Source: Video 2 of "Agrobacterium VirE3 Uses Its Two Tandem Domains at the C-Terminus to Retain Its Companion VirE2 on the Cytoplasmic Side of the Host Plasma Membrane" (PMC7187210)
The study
Agrobacterium tumefaciens delivers virulence proteins, including VirE2 and VirE3, into plant cells during DNA transfer. The authors tag these proteins, follow them inside living Nicotiana benthamiana leaf cells, and test what parts of VirE3 do.

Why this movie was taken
It is one of three matching movies of VirE2, made with bacteria carrying wild-type VirE3, VirE3 lacking two C-terminal stretches (amino acids 522-541 and 598-644; this movie), or no VirE3. Leaves of transgenic line Nb308A, which makes GFP1-10 and DsRed, were infiltrated with EHA105virE2::GFP11ΔVirE3(522-541,598-644) and imaged live by spinning-disk confocal two days later. Green: VirE2-GFPcomp, formed when bacterial VirE2-GFP11 meets plant GFP1-10. Red: DsRed, showing cellular structures. Single merged panel. The printed clock runs from 0 to about 2 min 35 s over 43 frames, about 3.7 s apart on average. Scale bar 20 µm.

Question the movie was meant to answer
Where is VirE2 in the host cells, and does its position change over time, when VirE3 lacks these two stretches?

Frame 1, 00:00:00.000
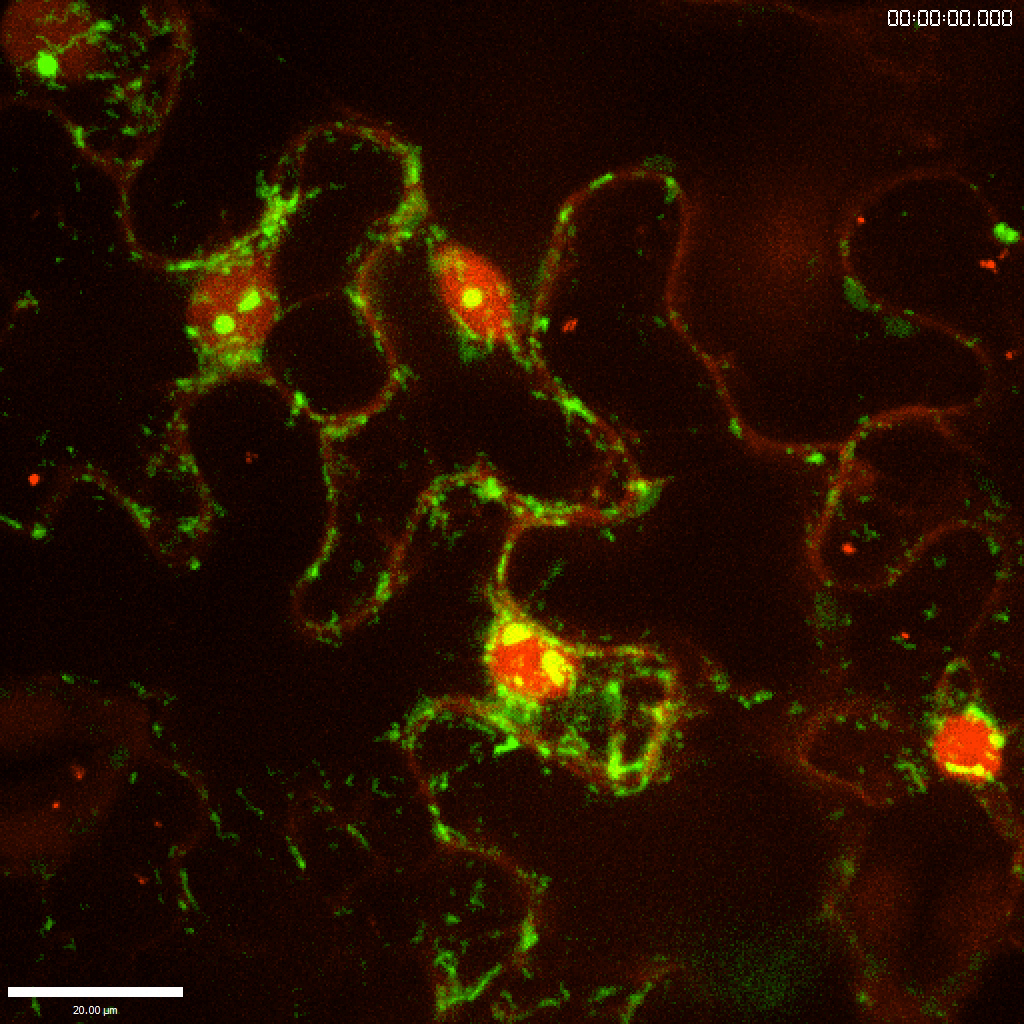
These are leaf epidermal pavement cells, whose interlocking lobes enclose large vacuoles that press the cytoplasm into a thin layer against the wall. DsRed traces that layer and fills the nuclei. Agrobacteria, unseen here, sit outside the cells and inject VirE2 through a type IV secretion system. VirE2-GFP11 fluoresces only after joining plant-made GFP1-10, so the signal reports protein already delivered. In other work, VirE2 coats the single-stranded T-DNA and travels along the ER/actin network toward nuclei (PMC5824935), though most delivered VirE2 stays cytoplasmic and little is found in nuclei (PMC8213393). VirE3 binds VirE2 and importin-alpha, and the two also meet at the plasma membrane (PMC8639510). Here VirE3 lacks two C-terminal stretches, and the movie tests where VirE2 sits and whether it moves without them.

Two days after infiltration, delivery is well advanced. VirE2 forms short filaments and clumps within the cortical cytoplasm, along the lobed cell margins and in the cytoplasm around nuclei, consistent with association with ER or actin, though neither is labelled. Several nuclei also hold one or more compact, bright VirE2 bodies within the DsRed-filled nucleoplasm, probably imported protein that has aggregated. At this resolution, VirE2 on the plasma membrane cannot be told from VirE2 in the thin cytoplasm beneath it. The dim, smooth ovals beside the margins are probably plastids rather than VirE2. One frame cannot show which pools are mobile.

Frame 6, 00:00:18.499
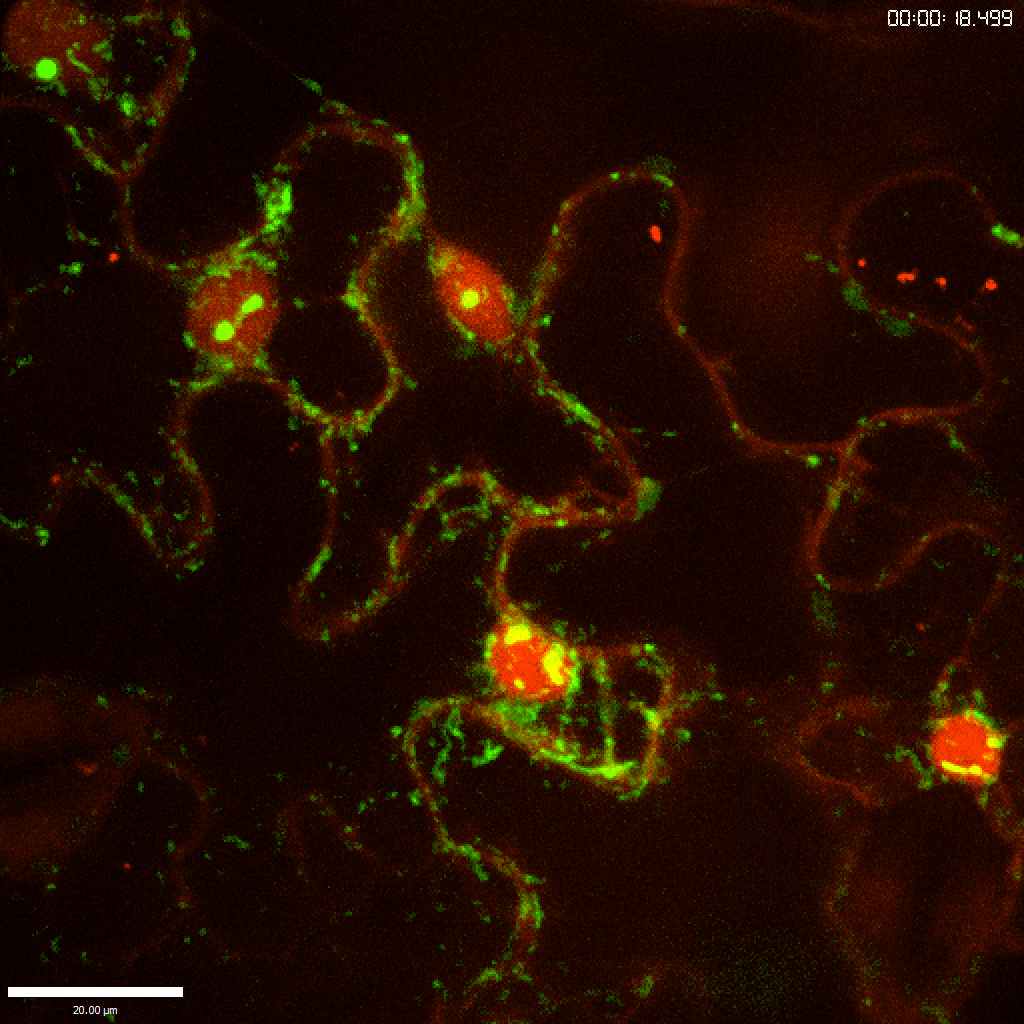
VirE2 now separates into a mobile cytoplasmic pool and a nuclear pool that holds its place. Within seconds, filaments and clumps along the lobed margins shift and regroup; after 18 seconds only about a fifth of the bright cytoplasmic VirE2 overlaps where it was, against under a tenth by chance. Beside the central nucleus, the tangled VirE2 comes to lie along strands crossing the pocket, and near the upper-left lobe VirE2 spreads onto a thin cytoplasmic strand. Plastid-like ovals and cell outlines stay put, so specimen drift cannot explain this. Cytoplasmic streaming probably carries VirE2, in plants driven by myosin XI on actin, often with the ER. Neither is labelled, and the coarse sampling prevents most filaments from being tracked individually.

The bright VirE2 bodies keep their number and arrangement inside the nuclei, as expected for aggregates held in nucleoplasm. No cytoplasmic filament visibly enters a nucleus. Many cortical filaments in the lower cells disappear from view, more likely by leaving the optical section than by degradation in 18 seconds. Thus, with this truncated VirE3, most cytoplasmic VirE2 is not anchored at fixed cortical sites, though the movie alone cannot show whether import is altered.

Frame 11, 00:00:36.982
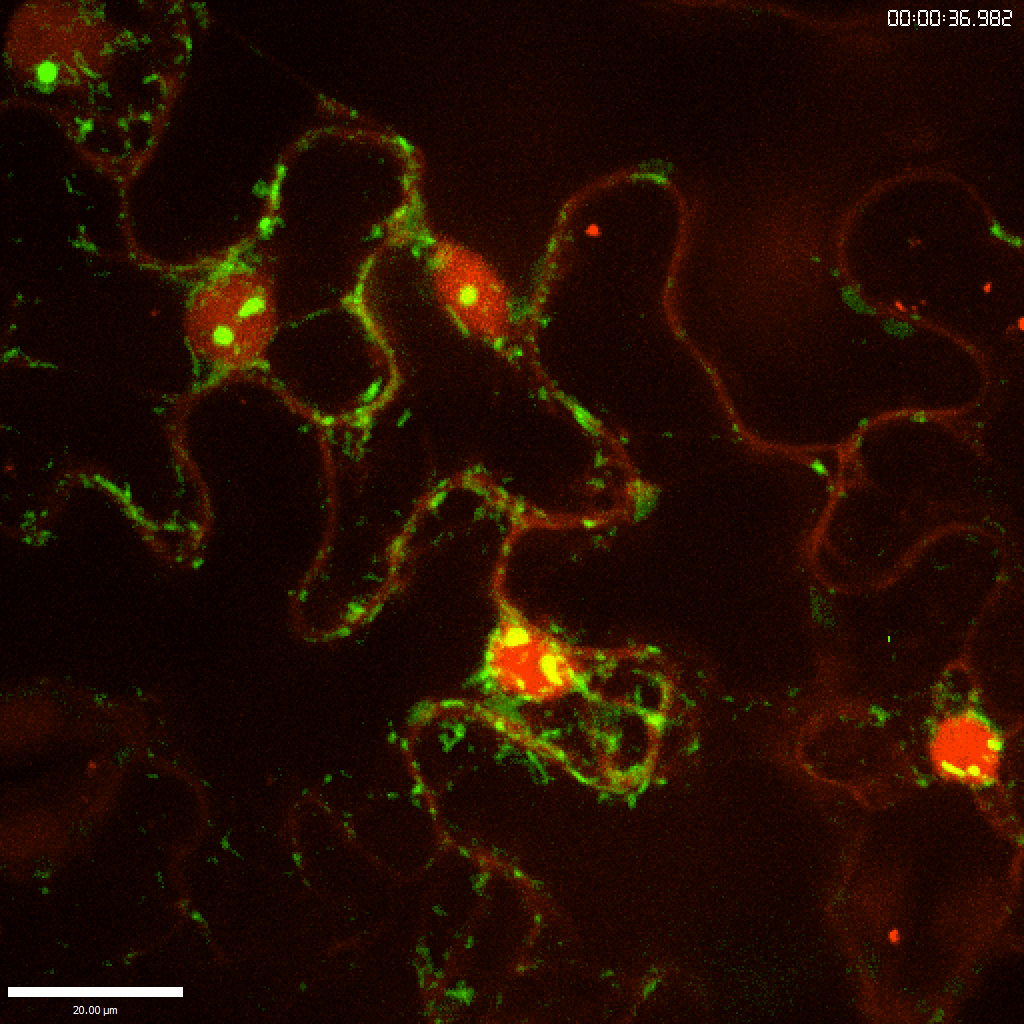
The vacuole-crossing strands are now remodelling, and VirE2 moves with them. Beside the central nucleus, the upright strand stays at about the same distance from the nucleus while a cross-link from the far margin joins it. The upright strand then breaks up, and a VirE2-lined strand from the nucleus meets the cross-link, so that together they curve across to the far margin. Actin-myosin activity probably pulls and branches these strands, but VirE2 could be a passenger on ER or filaments, or simply carried by the cytoplasm. VirE2 also extends along the thin strand joining the left nucleus to the opposite lobe margin, so the perinuclear and cortical pools share a physical route, though direction is unresolved.

The dense VirE2 clump above that nucleus breaks into smaller patches, while the intranuclear bodies persist. Patches newly appearing in the lower cells favour movement through the optical section over degradation, as suggested earlier.

VirE2-free DsRed specks, possibly aggregates in vacuolar sap, also wander; one travels about 7 µm in 18 seconds. Their motion is no evidence for VirE2 transport.

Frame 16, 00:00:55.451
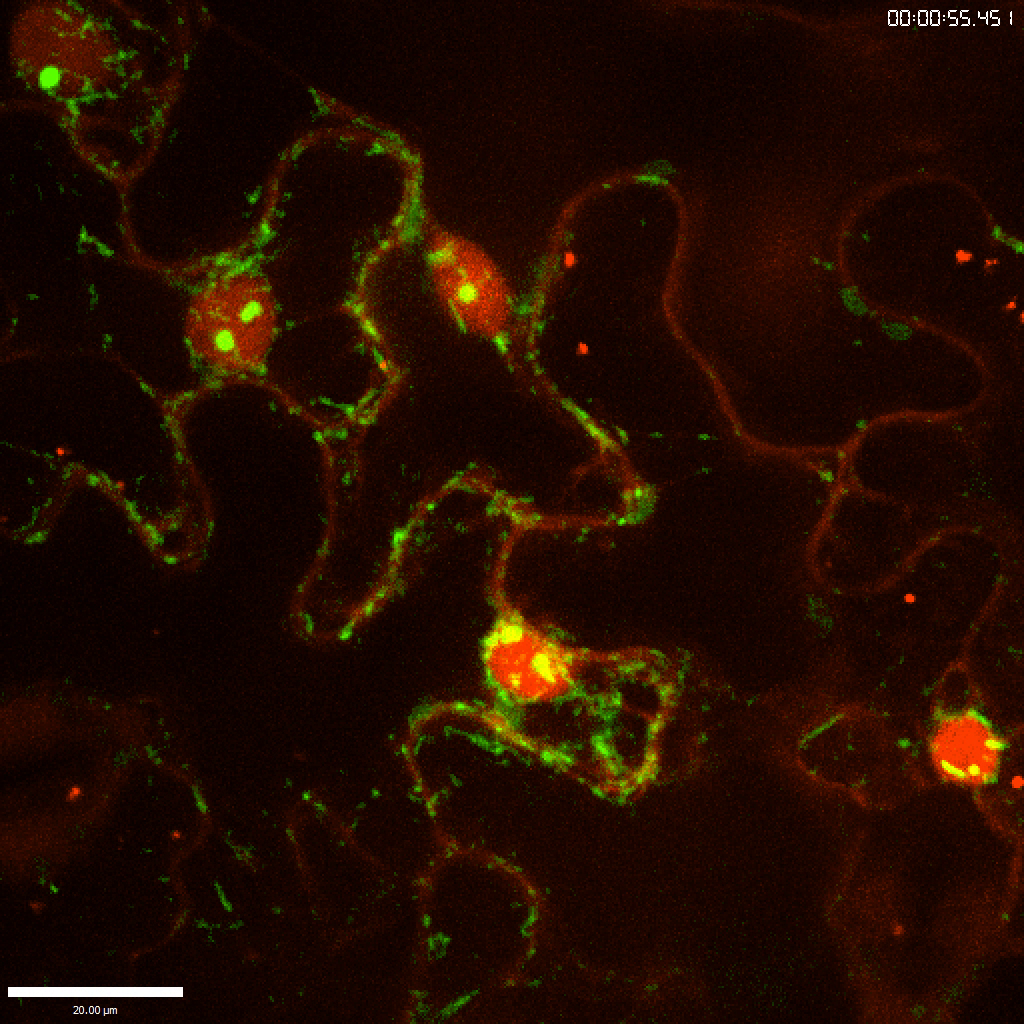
A new VirE2 patch is building at one nucleus while the cytoplasmic pool stays unevenly mobile. At the upper pole of the upper-middle nucleus, where VirE2 was faint, a compact patch brightens over about 15 seconds, growing from roughly 0.3 to 1.7 µm². It could be VirE2 docking or collecting at the nuclear envelope, a body forming inside, or one coming into focus as this nucleus shifts slowly toward that pole. No filament is seen entering, and the other bright bodies keep their arrangement.

In the pocket beside the central nucleus, VirE2 briefly lines a strand straight across the vacuole, then collects into clumps and an upright array within seconds. Yet along the lobed margin above this nucleus, a few bright patches stay near the same sites, and one lengthens along the margin. They may be tethered to slow cortical ER or actin, or be places where passing VirE2 repeatedly collects.

A DsRed-marked strand arches beside a lobe tip with little VirE2 on it, and VirE2 on the left nucleus's strand has thinned. VirE2 therefore does not fill cytoplasm evenly, which favours discrete cargo or filaments. Near the far-right nucleus, VirE2 newly lines a lobe margin.

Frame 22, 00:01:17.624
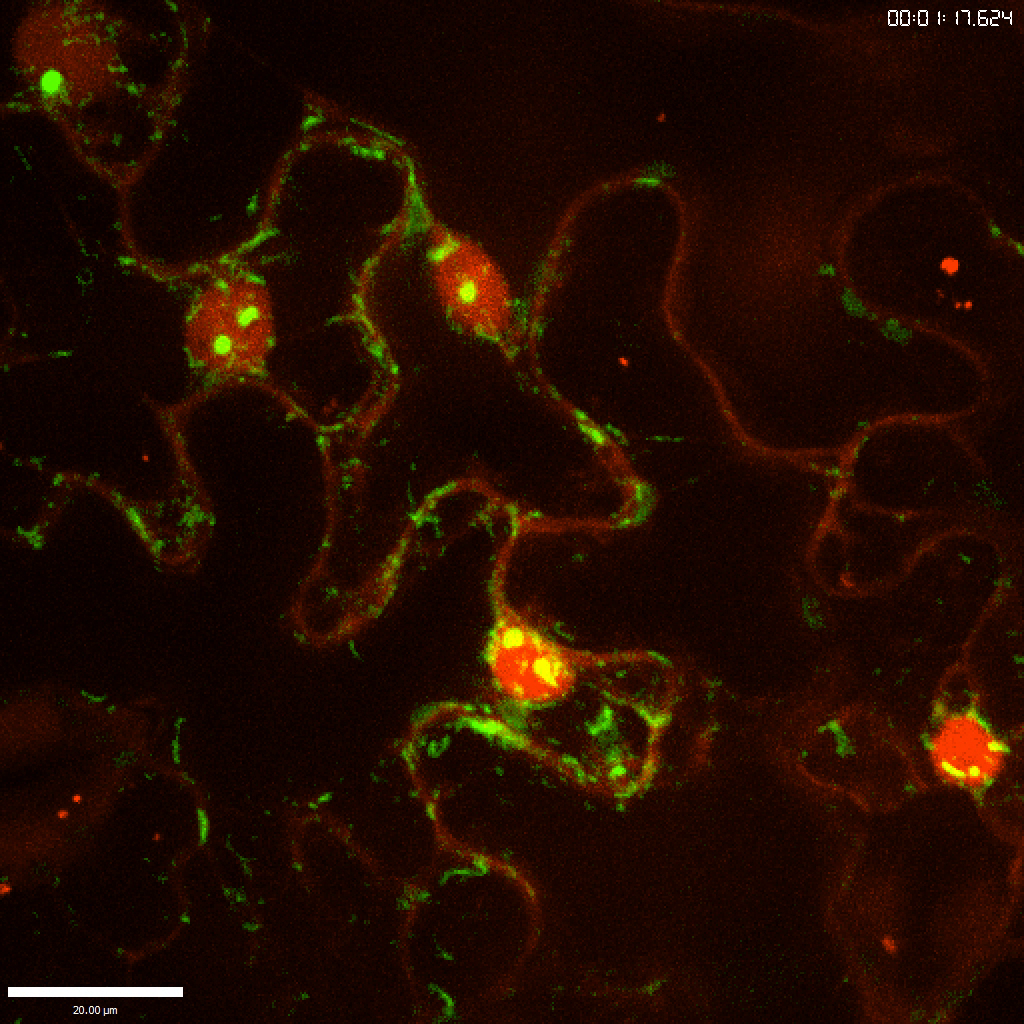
Cytoplasmic VirE2 keeps redistributing, and its resting places prove temporary, while the patch on the upper-middle nucleus keeps growing. On the lobed margin above the central nucleus, the patches that lingered earlier break up over about 15 seconds, leaving thinner filaments; the last bright one, at the lobe tip, clears after holding still for about 22 seconds. This weakens my suggestion of stable tethering there. Meanwhile VirE2 gathers into a dense streak on the margin just below that nucleus and stays for over ten seconds. Streaming probably stalls or converges there, or ER or actin bundles locally; new delivery could contribute, but would not explain patches dispersing elsewhere. A patch on the margin below the neighbouring nucleus persists, so dwell times differ between sites.

The pocket's upright array gives way to separate clumps. VirE2 beside the left nucleus thins, leaving a filament bundle along the adjoining margin, perhaps by outward movement or by leaving focus.

The polar patch on the upper-middle nucleus is now compact, about 2.5 µm², and keeps its place on the nucleus, so it is probably attached to or inside it. In the central nucleus, the upper body, a broad cap at first, has become rounder, though clearing of nearby rim VirE2 or bleaching could contribute. The other bodies hold their positions, with no visible exchange with cytoplasmic filaments.

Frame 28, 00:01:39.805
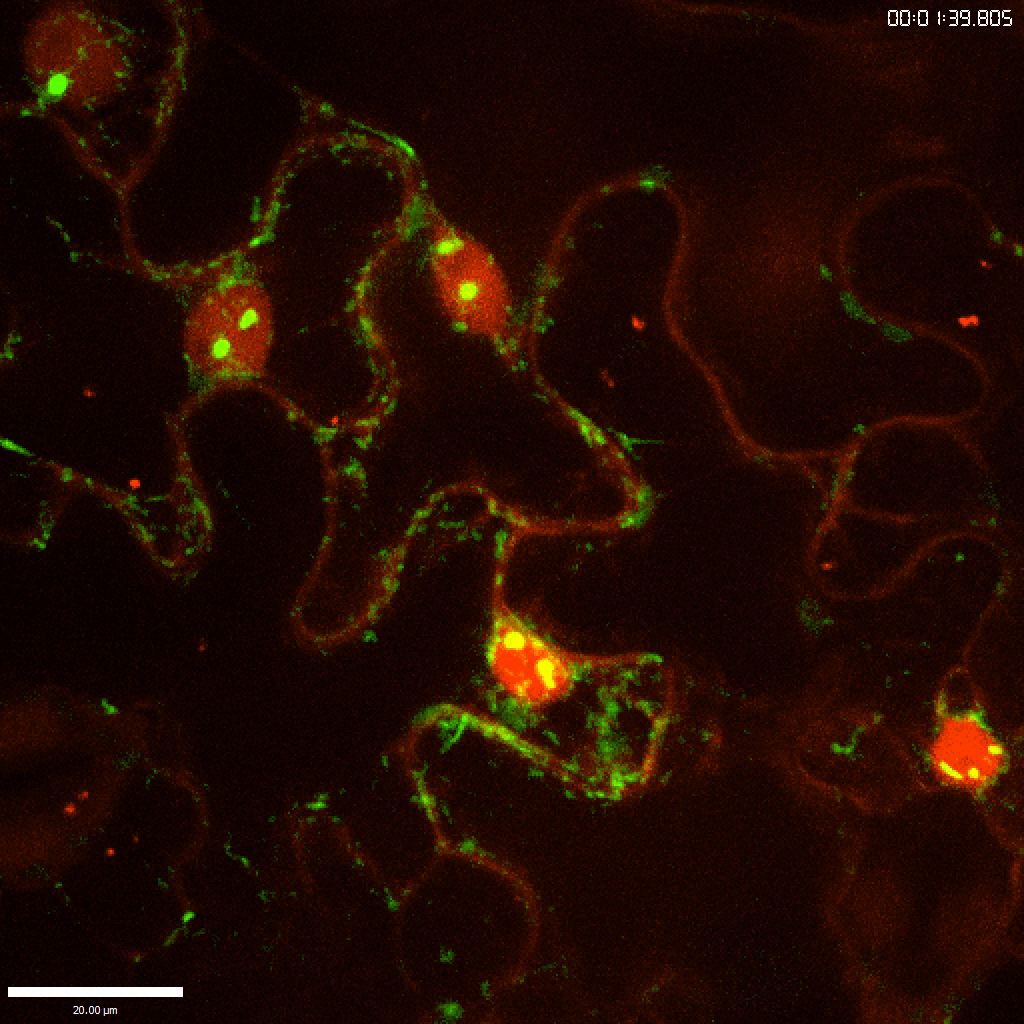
VirE2 spreads back out along the cortex from its latest gathering site. The dense streak on the margin below the central nucleus lengthens within about 10 seconds and now lines much of that margin in both directions, so this was another temporary pause. Redistribution along ER or actin probably thinned it, though cytoplasmic streaming alone could do so. VirE2 patches also recur along the margin linking this nucleus to the three-cell junction above, where there was little before, and the pocket's clumps re-form a mesh. At the far left, VirE2 newly lines a strand reaching the lobe. The patch below the neighbouring nucleus still endures, now stretched and branched.

The upper-left nucleus shifts about 1 µm while nearby margins stay fixed, and its bright VirE2 body moves with it. That supports a body held in or attached to the nucleus. The polar patch on the upper-middle nucleus grows further, to about 3.5 µm², then levels off, and it too travels with its nucleus. A brief passage of cytoplasm would not persist like this, but accumulation and focus change remain possible. Other intranuclear bodies keep their arrangement; no filament is seen entering a nucleus.

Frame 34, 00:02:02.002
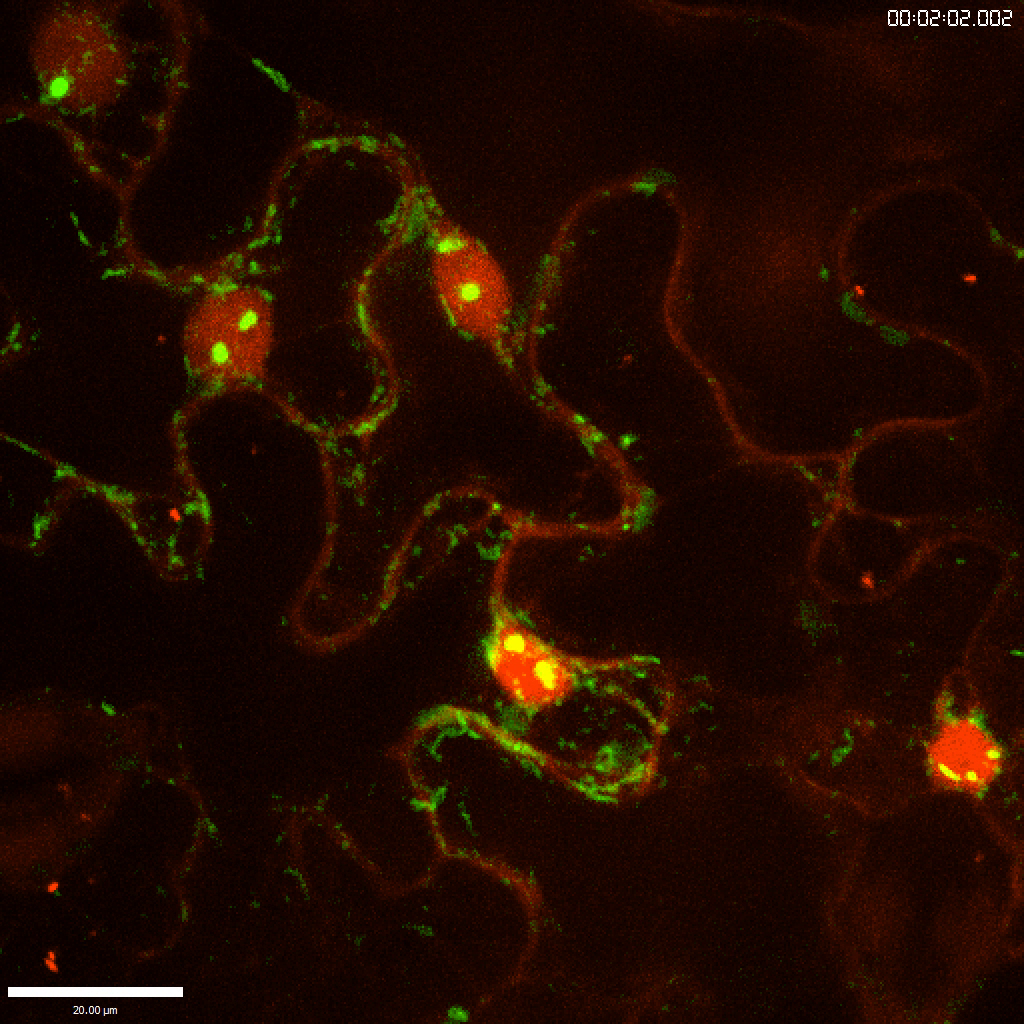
Cytoplasmic VirE2 now shows its clearest directed run so far. After lingering on the lobe crest between the two upper nuclei, a bright VirE2 filament appears to leave the lobe and run outward along the thin strand toward the upper left. If it is one object, it covers about 12 µm in the last 7-8 seconds, roughly 1.5-2 µm/s. That speed and its confinement to a strand fit myosin-driven streaming along actin and argue against free diffusion, though VirE2 may only be riding on ER or in flowing cytoplasm. Neighbouring filaments stay on the crest, so the cytoplasm does not move as one.

In the pocket, the VirE2 mesh opens into curved strands and gathers toward the far margin. Below it, VirE2 collects into a branched clump on the descending margin. The long-lived patch below the neighbouring nucleus has broken into smaller pieces, so it too was temporary.

The intranuclear bodies keep their number and arrangement, and no filament visibly enters a nucleus.

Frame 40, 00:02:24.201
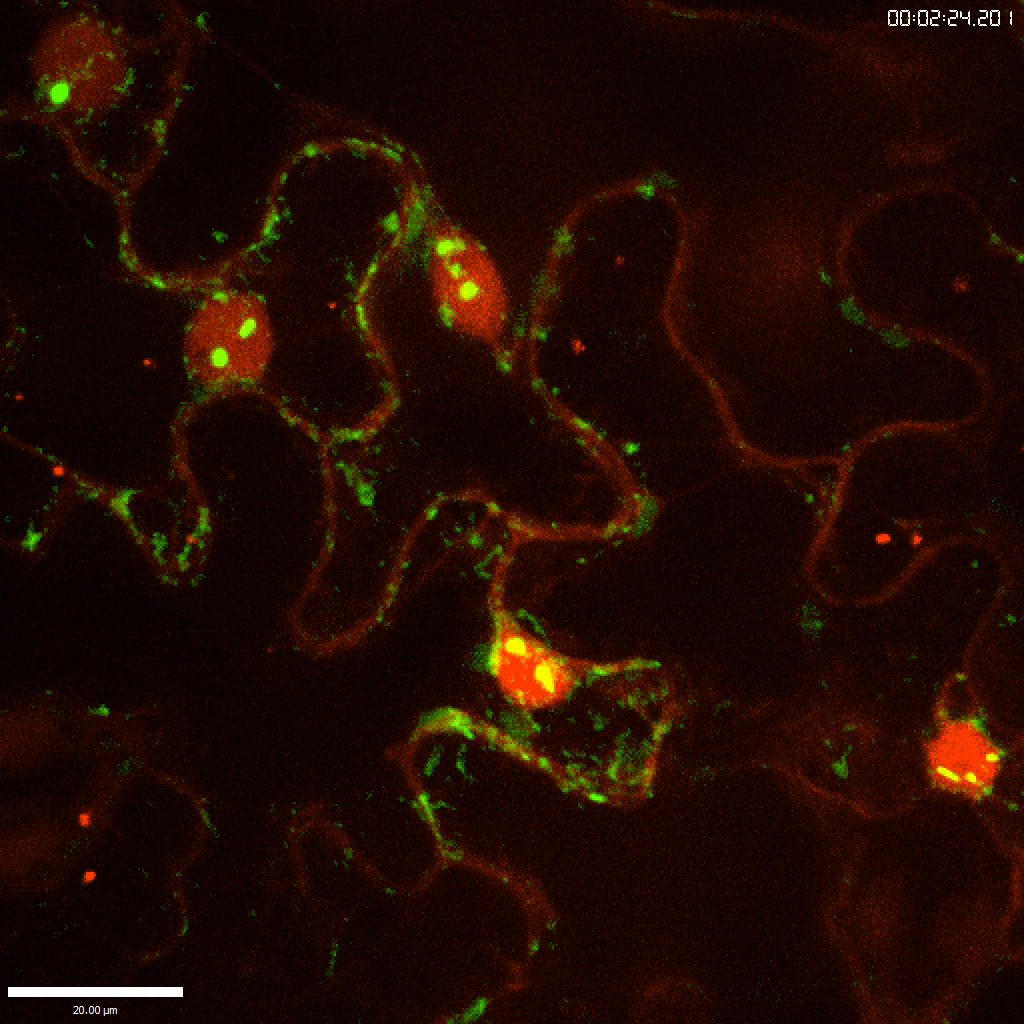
Cytoplasmic VirE2 now reaches a nucleus along the cortex. A bright filament on the shoulder of the upper lobe runs down the margin, slows near the upper-middle nucleus, then appears as a streak across that nucleus between its polar patch and bright central body. If this is one object, it covers roughly 13 µm in 15 seconds, in the opposite direction to the earlier run, so the lobe supports traffic both ways. It moves in bursts: a pause at the nucleus's neck, then about 6 µm in under 4 seconds, as fast as the earlier run. Within about 4 seconds the streak gives way to separate patches. A few seconds before it, another short streak lay across the lower part of the same nucleus and vanished by the next frame. Both probably passed through perinuclear cytoplasm or a fold over the nuclear surface; a single optical section cannot exclude entry, but does not demonstrate import.

On the same lobe's inner margin, another VirE2 streak travels around the lower bend, gathers into a clump at the junction and spills into the cytoplasm beyond. Actomyosin-driven streaming remains the likeliest motor. The other nuclei keep their bodies' arrangement, so the aggregates stay stable while the cytoplasm rearranges.

